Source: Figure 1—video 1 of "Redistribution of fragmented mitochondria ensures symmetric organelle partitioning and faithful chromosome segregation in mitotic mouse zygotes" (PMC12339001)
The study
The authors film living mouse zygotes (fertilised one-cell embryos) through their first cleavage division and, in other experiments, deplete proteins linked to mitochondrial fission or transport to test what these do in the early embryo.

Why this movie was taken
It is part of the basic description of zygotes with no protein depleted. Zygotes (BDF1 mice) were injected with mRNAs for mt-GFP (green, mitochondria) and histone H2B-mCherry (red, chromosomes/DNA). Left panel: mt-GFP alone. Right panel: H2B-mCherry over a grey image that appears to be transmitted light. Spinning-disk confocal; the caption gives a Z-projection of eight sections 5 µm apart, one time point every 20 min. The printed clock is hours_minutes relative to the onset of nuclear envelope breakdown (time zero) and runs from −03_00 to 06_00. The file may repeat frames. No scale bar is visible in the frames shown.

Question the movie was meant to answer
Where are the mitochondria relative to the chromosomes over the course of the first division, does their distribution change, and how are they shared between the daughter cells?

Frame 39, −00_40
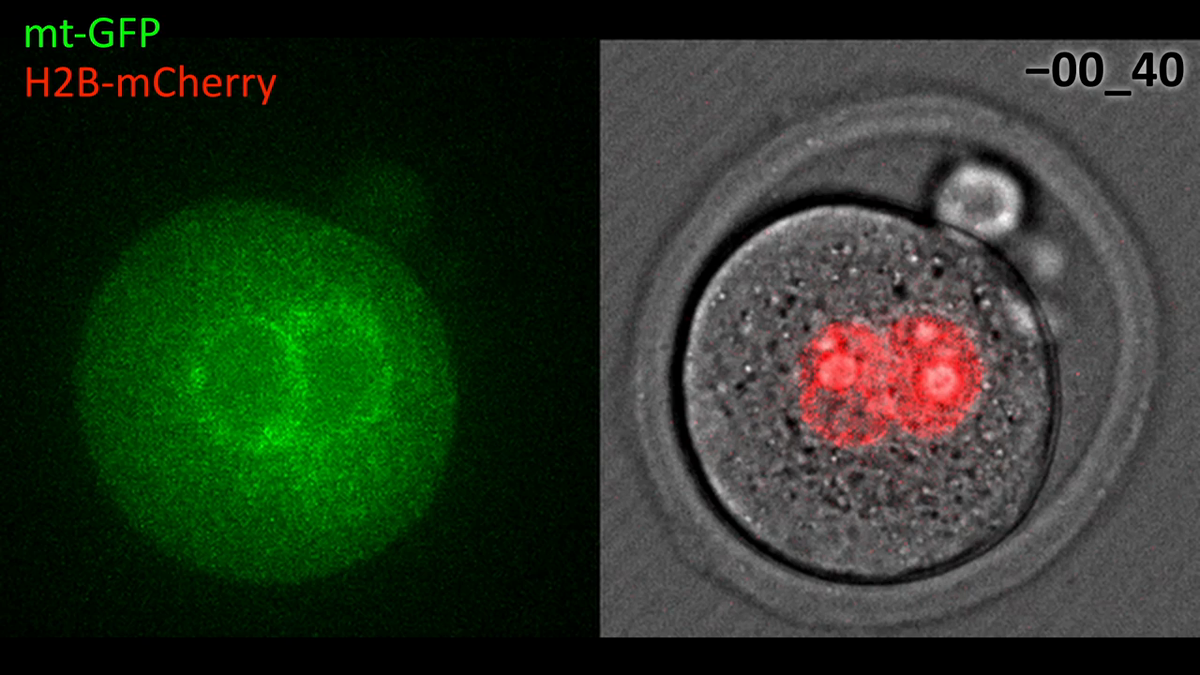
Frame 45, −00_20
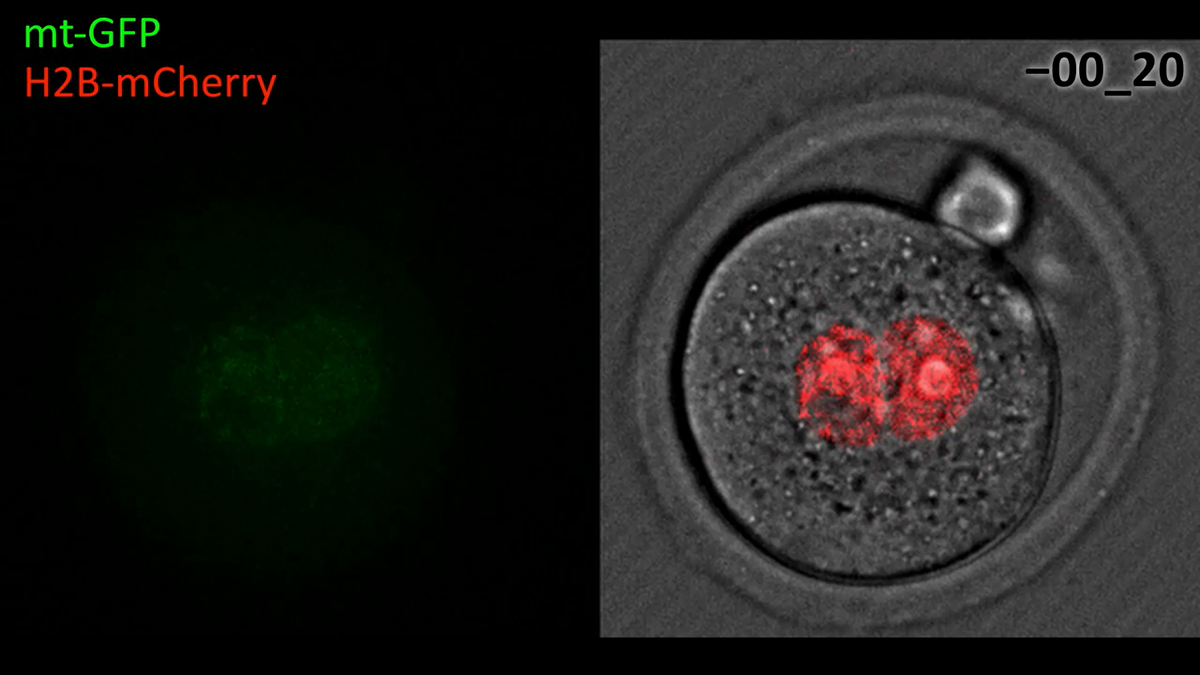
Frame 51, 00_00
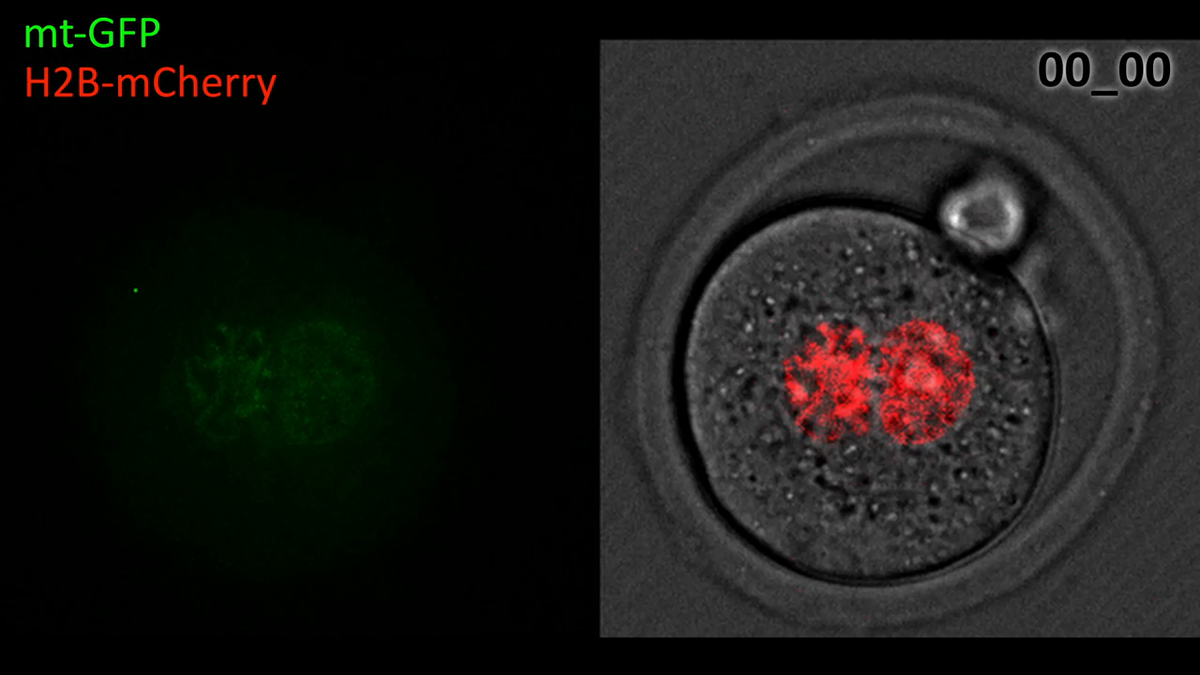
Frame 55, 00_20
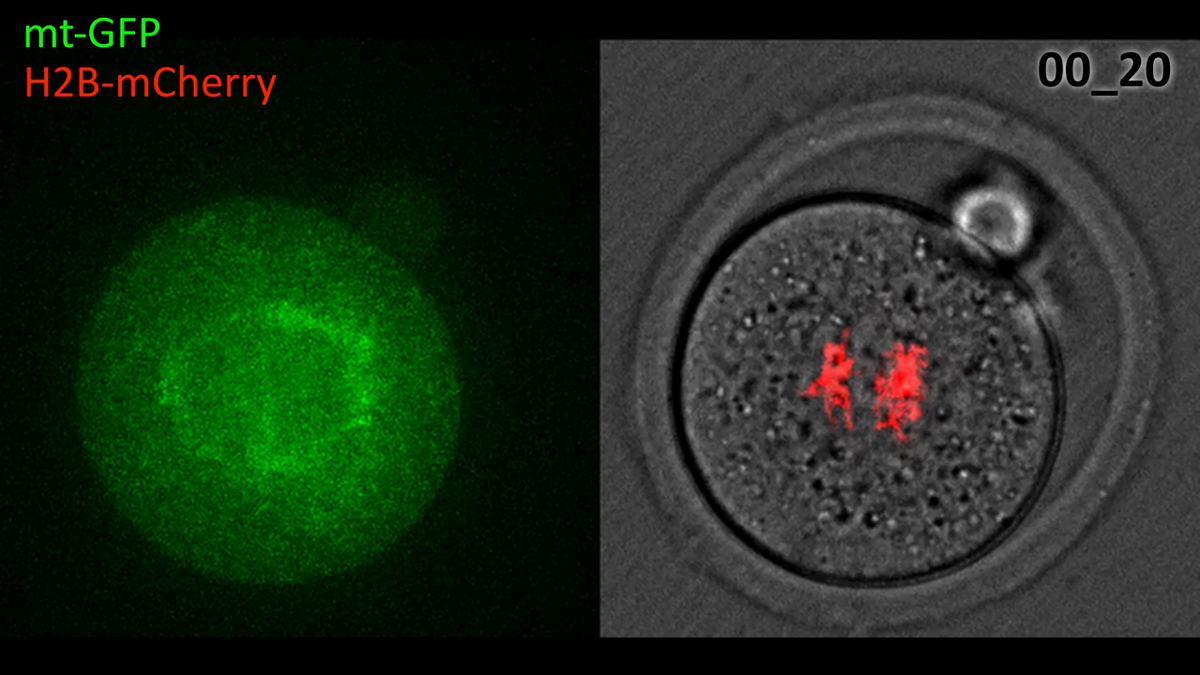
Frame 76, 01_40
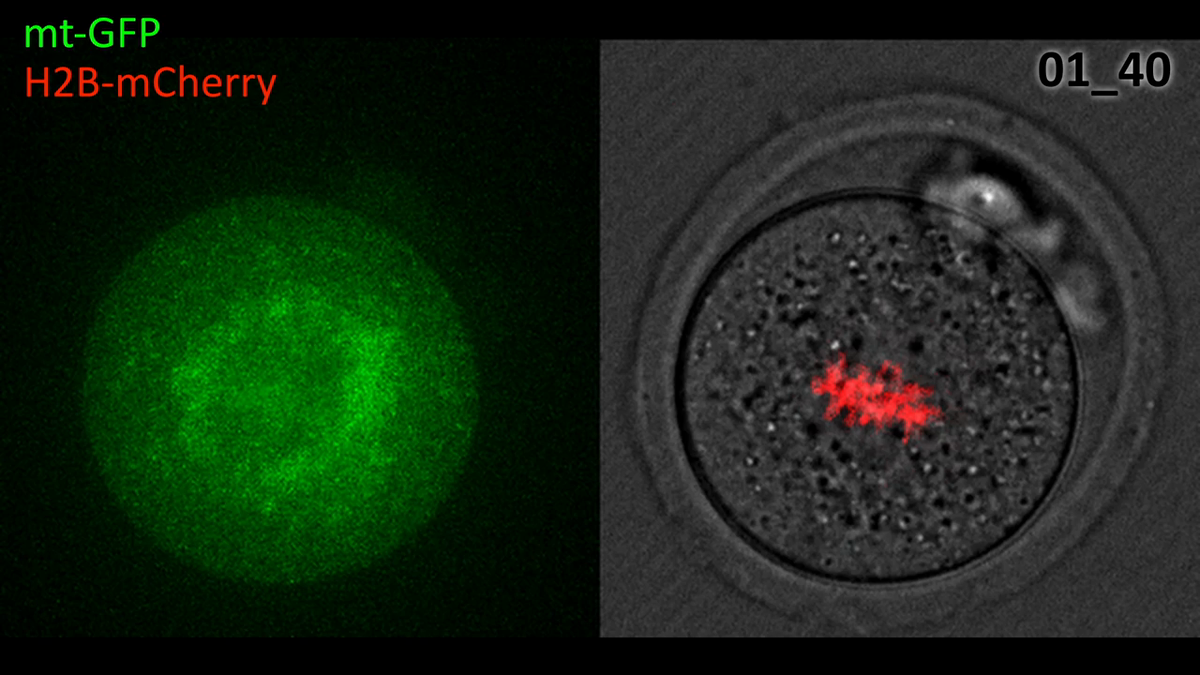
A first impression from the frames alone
The lagging genome condenses fully within one interval, far faster than the leading genome. Frames: the pronucleus farther from the polar body shows a chromatin gap at −01_00, coarse clumps at −00_20 and thick threads at 00_00, so its visible prophase lasts about an hour. At 00_00 the other pronucleus is still round and fine-grained with a faint ringed body, yet by 00_20 its H2B-mCherry is a compact ragged cluster like its neighbour's. The asynchrony is therefore erased abruptly. Inference: each pronucleus may set its own prophase pace, for example through nuclear import of Cdk1-cyclin B or condensin II. Envelope loss would then expose the laggard to mitotic cytoplasm and force rapid condensation with condensin I. Such a catch-up could keep the two genomes ready for one shared spindle despite different starting times.

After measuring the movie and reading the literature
Slower pronucleus catches up around envelope breakdown
In a one-cell mouse embryo the two parental chromosome sets start condensing at least 40 minutes apart but look alike one picture after envelope breakdown, largely because both sets shrink inward together; whether the late set really condenses faster was not shown.

What is missing comes first. Proving that the late genome condenses faster needs 1-2 min sampling, full depth, and an envelope and a parental marker. None exists here, and a clear smooth-to-threads jump is seen in only 1 of 4 testable zygotes.

A fertilised mouse egg carries the parental genomes in two pronuclei that must reach mitosis together. The first reader saw one condense over an hour and the other go from fine-grained to compact in one 20-min step, and proposed a forced catch-up.

The asynchrony is real. The pronucleus far from the polar body coarsens from 60-80 min before envelope breakdown; the other stays flat until -40 min. At time zero one is threaded and the other round with a ringed body. A second rendering of H2B, present at that time in the panel labelled mt-GFP, agrees. The late pronucleus has a sharp outline, so depth blur is not the cause.

'Full condensation within one interval' is only partly right. The late pronucleus was already clumped at time zero: texture 0.234, against 0.249 at +20 min. Its rise at -20 is less secure, because the display contrast changed there and a noise-based ratio did not rise. What changes abruptly is the space the chromosomes fill, in both sets at once: 8798 to 2834 px and 9651 to 4081 px. Both sets also gather within one interval in the three other testable zygotes. I infer the gathering step after envelope breakdown known in mouse embryos, a nuclear actin contraction lasting minutes. Gathering was then read as condensation.

A true catch-up remains possible. By texture the laggard takes about 40 min against 80-100 min, each end uncertain by 20 min. In a Drp1-depleted zygote (Figure 5-video 1) the leader takes about 75 min, while its partner is smooth at time zero and threaded 15 min later. But that partner had been dimming, shrinking and softening, as if leaving the imaged depth. Two further movies show mild asynchrony.

The paper prints both uneven images, in Figures 1A and 5A at 0:00, without comment, and the passages searched do not raise it. In cattle, asynchronous envelope breakdown occurred in 19 of 21 embryos, with a lag of 2.5-7.5 min, taken to mean independent cell-cycle control in shared cytoplasm. The asynchrony is a new case of a known kind. Only a faster pace of the late genome would be new. Cdk1 import and condensins are untested here.

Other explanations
R1, fixed delay at the same rate: For - laggard 0.127, 0.174, 0.234 over -40 to 0 resembles the leader's 0.177 to 0.323 over -60 to 0. Against - both sets are compact at +20. But compaction is the shared gathering step, so this does not prove faster condensation. About 40% for the main movie, 15% for fig5-video1.
R2, late set only blurred by depth: Against in main - sharp edge, ringed body, granules. For in fig5-video1 - laggard edge widens from about 5 to 9 px, hull shrinks 7802 to 5729 px and signal falls before NEBD, as if leaving the imaged depth; leak or true shrinkage fit too. 5% main, about 35% fig5-video1.
R3, display or saturation artefact as the whole explanation: contrast changes are present but cannot make one set threaded and the other granular in one image. 5%; as a distortion of onset times, likely.
R4, condensation forced by exposure to mitotic cytoplasm (reader's mechanism): plausible from known biology, untested. 30% as a contributor.

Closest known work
Nearest: PMC8563290 (opened), bovine zygotes: asynchronous NEBD in 19 of 21 live embryos, delay 2.5-7.5 min; says the two pronuclei can independently regulate cell-cycle progression in shared cytoplasm. Same: independent pace, then joint mitosis. Differs: species; NEBD, not condensation; no catch-up measured in the passages read. Left as new: only the possibility that a late mouse pronucleus condenses faster.
PMC12719554 (opened), commentary on Hernandez et al.: nuclear actin gathers chromosomes within minutes of NEBD in mouse embryos. Matches the collapse of both sets; no pronuclear asynchrony in the passages read. Primary paper not opened.
PMC2652114 (opened), Wolbachia incompatibility in insects: male pronucleus late in Cdk1 activation and NEBD, with condensation defects. Opposite outcome: the laggard does not catch up.
PMC4491702 (abstract only): paternal genome without HP1E condenses late and missegregates in flies.
From memory only: older mouse work on unequal condensation of male and female chromosomes at first mitosis; not found by search.

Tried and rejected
Repeated frames as the cause of abruptness: rejected, but they hide nothing finer than 20 min. Depth blur of the main movie's laggard: rejected. Texture-to-shuffled-noise ratio: leader 5.07 to 6.41, laggard 5.05 to 5.86, with no laggard rise at -20; kept as evidence against an early laggard onset. Parental identity: in main the two pronuclei are equal in area (about 9500 and 9300 px) and closeness to the polar body is not proof; in fig5-video1 the larger one leads (10135 v 7802 px), which fits paternal-first but is unproven. H2B sums fall after NEBD, so signal was not used as DNA amount.

